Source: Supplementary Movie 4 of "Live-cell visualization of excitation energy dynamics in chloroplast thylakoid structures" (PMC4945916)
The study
The authors use high-speed 3D spinning-disk confocal microscopy (SCLIM) with 3D deconvolution to image chlorophyll's own fluorescence inside chloroplasts of living protonemal cells of the moss Physcomitrella patens, in two wavelength regions at once.

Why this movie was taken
It is the 3D time-lapse part of the study, a close-up of one granum (stack of thylakoid membranes) in a wild-type cell. The white circle marks the granum. Left: merge; middle: cyan, 650–665 nm, called F-APM and assigned by the authors mainly to antenna pigment molecules; right: red, longer than 677 nm, called F-PSII and assigned mainly to photosystem II. No dye or fluorescent protein is used; excitation is at 473 nm. The two regions are recorded on separately optimised cameras, so their brightness should not be compared. Each 3D image is built from 10 sections 0.05 µm apart (0.5 µm deep), taken every 1.47 s. The file has 20 frames; no clock or scale bar is visible in the frames checked.

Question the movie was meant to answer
Do the position and shape of each signal in and around the granum change over time, and how do the two compare?

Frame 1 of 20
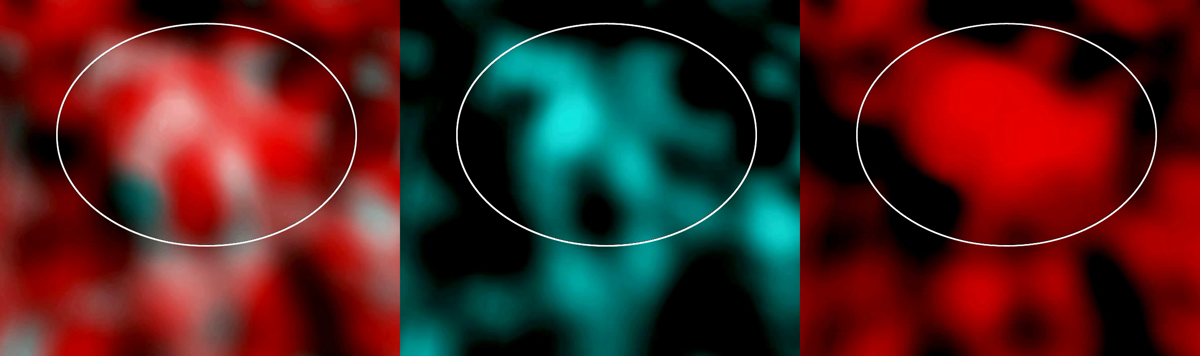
The granum is absorbing the 473 nm excitation light, and its chlorophyll re-emits a small part of that energy as fluorescence, which is the only signal here. A granum is a stack of appressed thylakoid membranes joined to unstacked stroma lamellae. From other work, photosystem II and its light-harvesting antenna are concentrated in the stacks, while photosystem I and ATP synthase sit in the stroma-exposed membranes. Antenna pigments normally pass excitation to the reaction centres within picoseconds, so fluorescence reports energy that escaped photochemistry and heat loss; brightness is not a simple count of proteins.

At the start, F-PSII forms a broad, nearly continuous mass across the granum, with weaker patches outside that may be neighbouring grana or connecting membranes. F-APM is patterned differently: it has one intense focus within the F-PSII mass, and branching strands run from it past the granum's edge. The two overlap only partly, since F-PSII persists in a gap between F-APM strands and a small F-APM patch at the margin lacks F-PSII. F-APM may therefore come partly from antenna pigments poorly coupled to photosystem II, perhaps at granum margins. The finest shapes are near the resolution limit after deconvolution. The following frames will test whether either pattern moves.

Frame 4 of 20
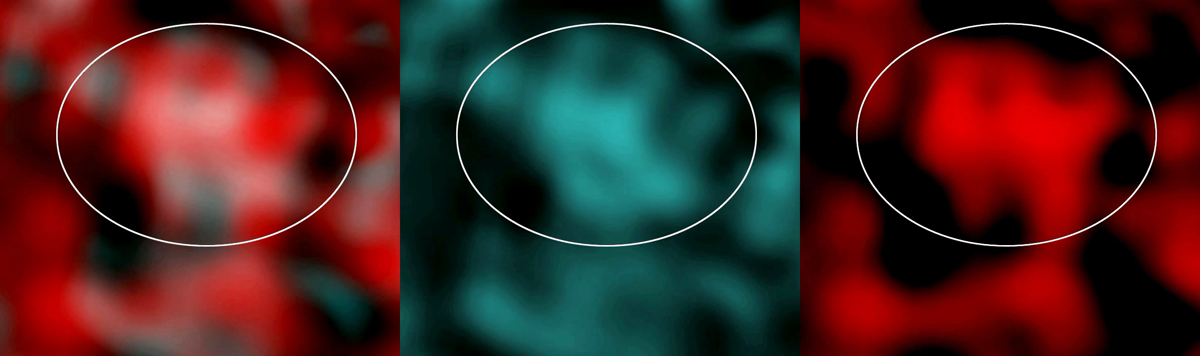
Over about 4.4 s the granum keeps its place, while the F-APM pattern inside it changes at every 1.47 s step. The first focus and strands give way to two foci, then one compact central focus, then a broad patch. F-PSII stays one mass throughout. It changes mainly at its edge: bright F-PSII shrinks from about 69% to 55% of the encircled area, and a notch now indents the lower margin. That stable mass argues against drift of the whole stack as the main cause.

Antennae may be passing on their energy more or less completely from place to place, but noise amplified by deconvolution could equally redraw a weak signal. Antenna migration is a poorer fit, since diffusion of photosystem II complexes in grana is reported to take minutes (PMC13070708).

The F-APM gap seen at first had filled by the next time point, and F-APM now lies mostly over F-PSII, which weakens my suggestion of a granum-margin pool. Some mismatch remains: F-APM extends into the new F-PSII notch.

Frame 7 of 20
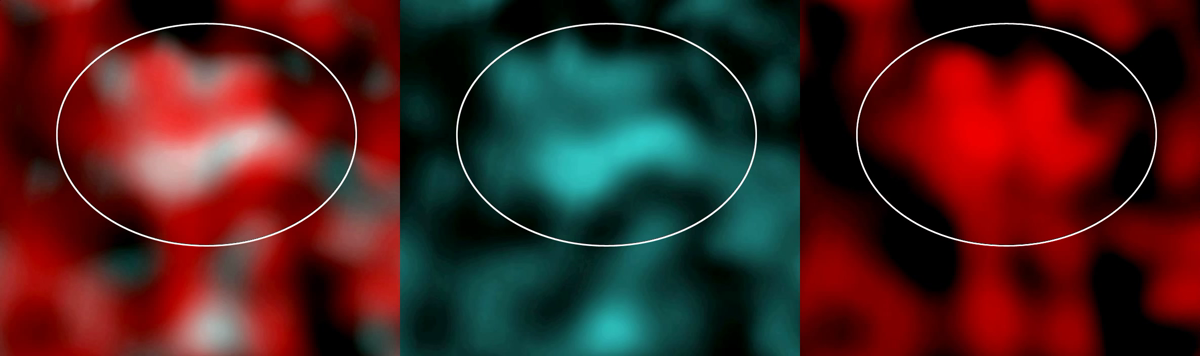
The granum still holds a stable photosystem II core while its F-APM pattern changes faster than any single structure can be followed. Over about 4.4 s the broad F-APM patch becomes an arch, then a ring around a dim centre, and now a slanting band across the lower middle of the stack. F-PSII remains one mass, with its upper edge now two-lobed. Its lower notch refilled gradually, so that notch was no lasting gap in the membranes; while it was still dim, F-APM was dim there too, under the arch.

F-PSII is as strong inside the F-APM ring as around it, so chlorophyll-containing membrane remains there. The two signals do not simply trade off, however, because the new F-APM band lies over F-PSII.

So far, successive F-APM images are no more alike than images several steps apart, whereas successive F-PSII images are slightly more alike. A moving structure should leave some likeness between steps. F-APM therefore reflects either yield changes faster than 1.47 s or noise. Single antenna complexes can blink off for seconds (PMC4870570), but a granum averages very many.

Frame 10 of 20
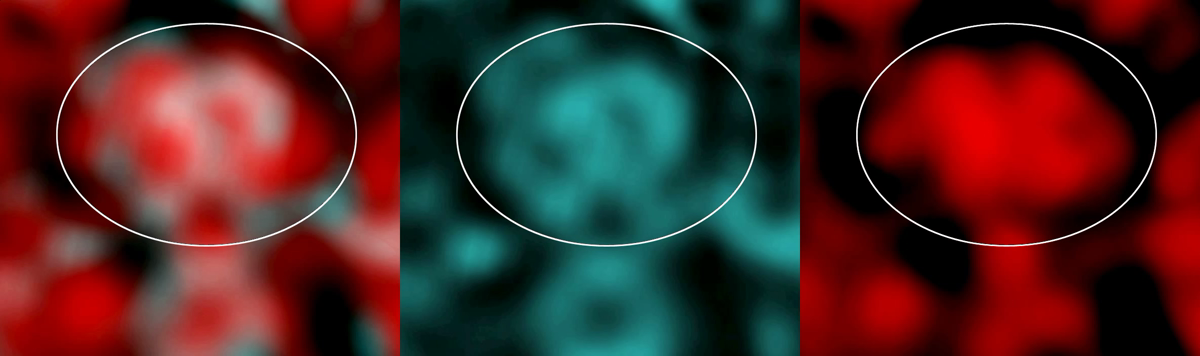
The granum keeps its place while its F-APM emission again differs at every step, and F-PSII now proves less steady than I wrote. Over these 4.4 s the F-APM band becomes a compact slanting patch, then a lobed patch with a separate strand at one side, and finally a more even mesh of loops around dim pockets. F-PSII still fills those pockets, so they are not gaps in the chlorophyll-bearing membrane.

F-PSII's bright core narrows along the same slant as F-APM one step in, then broadens and recovers two lobes. This brief agreement suggests a shared influence, perhaps slight tilting of the stack or a local change in fluorescence yield; F-PSII's return argues against lasting loss of photosystem II.

Just below the granum, F-PSII forms a ring one step in, around a hole where it almost vanishes and F-APM is dim too. The hole has filled by the next step, too briefly for membrane rupture and repair to be likely. Two steps after that ring, F-APM makes a loop at nearly the same site around persistent F-PSII. Small focal or membrane shifts, or noise, could produce either.

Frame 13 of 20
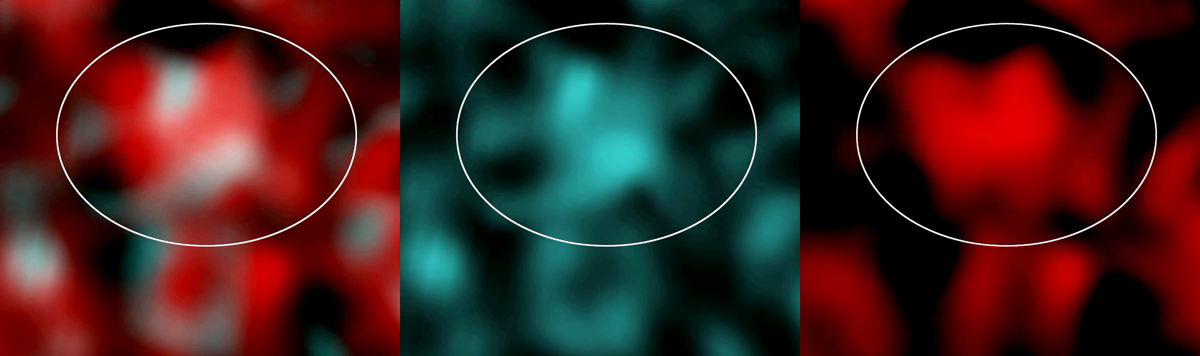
The granum keeps a recognisable photosystem II core, but F-PSII begins to fade around it: against the previous three time points its margins average about a fifth dimmer, while the centre loses only a few percent. Bleaching, photoprotective quenching or a slight focus change could contribute. F-PSII slants partway through, then shows two upper lobes on a narrower mass because its flanks have dimmed.

The F-APM mesh gives way to separate strands and foci, then to patches around a dim slot, the largest change between steps so far, and finally to two bright foci joined by a broad patch. F-PSII is strong within that slot. One F-APM strand briefly crosses a small dim pit in F-PSII, and a focus now sits by the cleft between its lobes; the second focus overlaps F-PSII. The two emissions can therefore separate locally without simply trading off. Less complete energy transfer at the cleft is possible, but unproven.

The F-APM loop below the granum was lost, and another now surrounds F-PSII in the same region, though not at quite the same spot. Two loops in four time points are no more than chance might give in so variable a signal, so they do not show a persistent membrane arrangement.

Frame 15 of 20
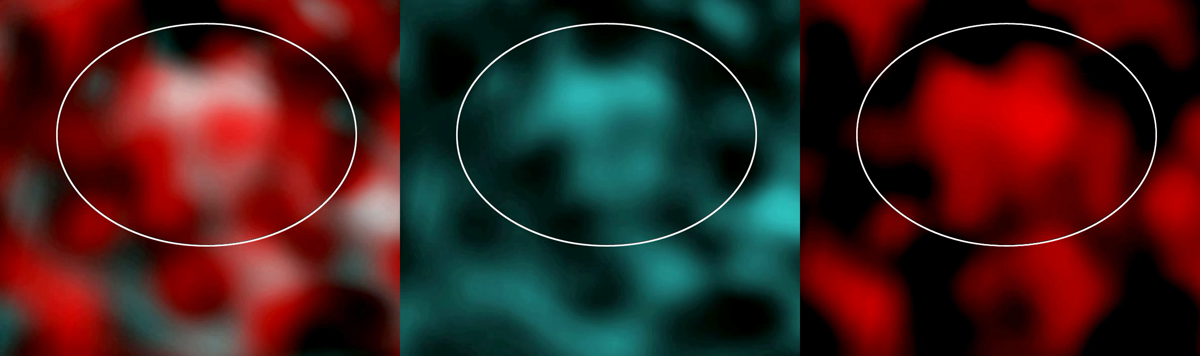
The granum's photosystem II core holds its two-lobed upper outline through these 2.9 s, while its antenna emission changes from one 1.47 s step to the next and is about 15% weaker over the granum than in the previous three time points. The two F-APM foci weaken into a broad patch, then F-APM gathers across both lobes with a fainter loop beneath. The focus beside the cleft has gone and F-APM now largely follows the lobes, which weakens my suggestion of less complete energy transfer at the cleft.

The loop's dim centre sits over strong F-PSII. Efficient energy transfer there could dim the antennae, but the overlap above again rules out a simple trade-off. F-PSII also changes lower down, separating into leg-like extensions with F-APM partly between them.

Below the granum, the F-APM loop breaks up while F-PSII again forms a ring around a dim centre, still present one step later. F-APM is dimmer at that centre as well, so energy passing from antennae to photosystem II cannot explain it. A real gap between membranes, small membrane or focal shifts, or deconvolved noise remain possible.

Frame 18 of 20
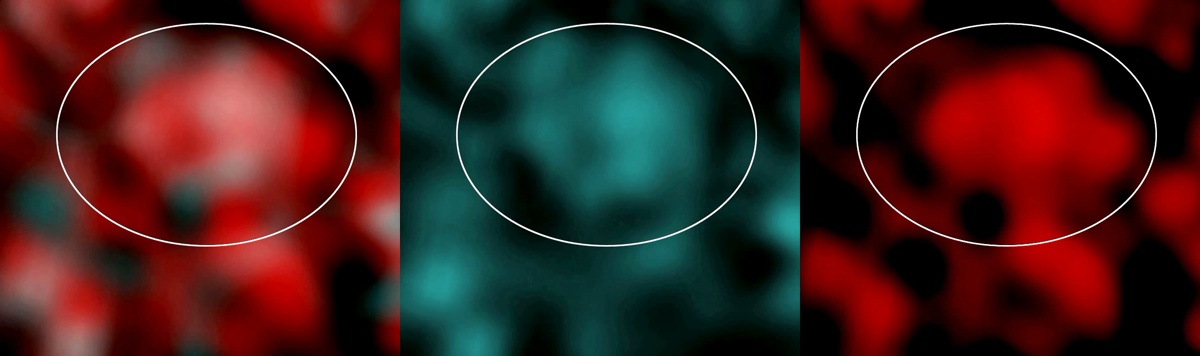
The granum keeps its photosystem II core in place, but over these 4.4 s the outline of that core changes. F-PSII's upper cleft shallows, the outline becomes a single slanting dome, and the mass then broadens with a lobe at one side. The two lobes, which recurred over roughly 12 s, were therefore a temporary arrangement; what persists is the bulk of the core.

F-APM still changes more completely, from two joined foci to split strands around a dark pit, then to one broad patch over most of the core. F-PSII beneath that pit is about as bright as just around it, whereas a round F-PSII gap now at the lower margin contains weak F-APM. Mismatches in both directions may mean that the signals sample partly different chlorophyll pools or fluctuate independently, though deconvolved noise could do the same.

Below the granum, the F-PSII ring fills, splits into two patches with F-APM partly between them, then regains a dim centre. That reversal argues against lasting membrane rupture or photosystem loss; small focal or membrane movements, or noise, remain possible.

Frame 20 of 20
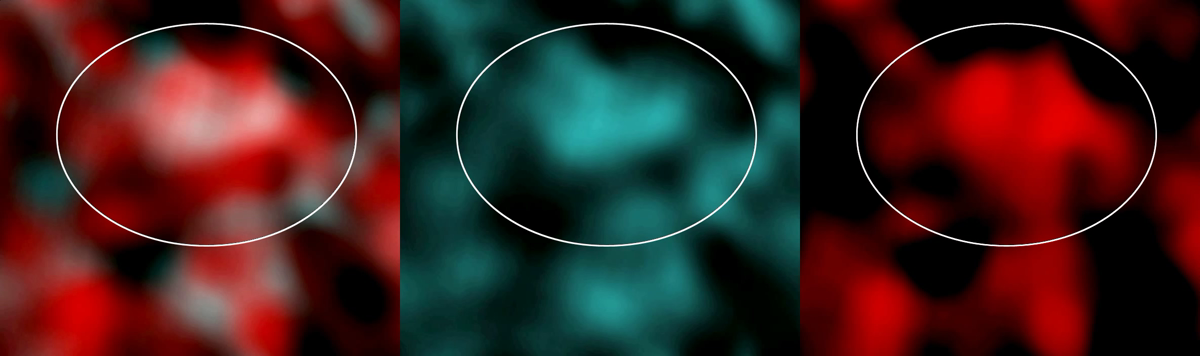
The granum ends the movie, about 28 s after it began, with its photosystem II core still in place but both signals weaker. Comparing the first and last five time points, displayed F-PSII falls by about 23% and F-APM by 15% over the granum. F-PSII loses more at the margins (30%) than centrally (14%), so uniform bleaching alone does not explain it unless processing exaggerates faint parts; quenching or focus could contribute.

F-APM last breaks from a broad patch into two joined foci beside a dark pit, where F-PSII is still bright, then gathers into a notched patch over most of the core. F-PSII slants, then shows two weak upper lobes again. Its bridge to the membranes below narrows, then strengthens within 1.47 s, more probably fluctuating emission or focus than membranes separating and rejoining.

Overall, F-PSII's changes persist for a few seconds, as real slow change or drifting focus would, while F-APM's fine pattern carries no detectable memory from one step to the next. Averaged over time, the two signals share nearly the same territory. Stably packed photosystem II with fluctuating antenna yield fits, but so does photosystem II with mostly noise in the fine F-APM pattern.

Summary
The granum's stacked thylakoid membranes hold chlorophyll proteins that absorb light and pass its energy to reaction centres; fluorescence is the small fraction that escapes. Over about 28 s the stack stayed in place with a persistent F-PSII core, assigned mainly to photosystem II. Its outline varied: a broad mass at 0 s, two upper lobes recurring from 8.8 to 20.6 s, a single dome at 23.5 s, and weak lobes again at 27.9 s. Displayed F-PSII also faded between the first and last five time points, by about 14% in the centre and 30% at the margins.

F-APM, assigned mainly to antenna pigments, changed more completely at each 1.47 s step and weakened by about 15%. A focus with strands at 0 s was followed by a slanting band (8.8 s), two joined foci (17.6 s), a patch above a loop (20.6 s) and a notched patch (27.9 s). F-PSII usually continued through F-APM's dim pockets, so the membrane had not disappeared there. Photosystem II probably stays packed in the stack. Whether antenna yield really fluctuates, or noise redraws the fine F-APM pattern, is open.

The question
Partly answered. The granum does not move measurably, but both signals change shape, and differently. Within the granum, successive images correlate at about 0.88 for F-PSII and 0.63 for F-APM. F-PSII's departures from its average persist for a few seconds; F-APM's show no detectable memory even after one step, so the movie gives no evidence of antennae travelling from place to place. Averaged over time, the two occupy nearly the same territory (correlation 0.93). At single moments they overlap incompletely: F-PSII fills an F-APM gap in frame 1, F-APM crosses both lobes in frame 15, and an F-PSII gap contains weak F-APM in frame 18. Their departures agree weakly but more than chance (0.19), so some fluctuation is shared, through focus, slight motion, yield or overlap of the spectral regions; they do not simply trade off. One granum, without a fixed-sample control, cannot separate energy-transfer changes from noise.

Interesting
First, F-APM loops sometimes enclose F-PSII, inside the granum (frames 6 and 15) and below it (frames 10 and 13). They could mark antennae around better-coupled photosystem II, but random patterns of the same grain and variability make closed pockets at least as often, so confidence is very low. Fixed chloroplasts deconvolved identically would test for artefact; lifetime imaging would test coupling.

Second, F-PSII-poor pockets persist beside the granum: one off its lower flank stays nearly empty of F-PSII in all 20 frames, and F-APM is usually weak there too. A variable F-PSII bridge links the granum to membranes below, where F-PSII itself forms a ring around a hole in frames 8, 14, 15 and 18. The pockets may be stroma and the bridge connecting lamellae. I am confident the flank pocket persists, but unsure what it is. Correlative electron tomography could identify it.

Third, F-PSII fades most outside the core, by about 34% around the granum. Bleaching, photoprotective quenching, focus drift or image processing could cause this. F-APM's bright first focus is not evidence of fading, because that frame's F-APM panel is drawn with higher contrast than the rest. Raw intensities, dark recovery, varied laser power and moss mutants lacking both quenching triggers, PSBS and LHCSR, would separate the causes.

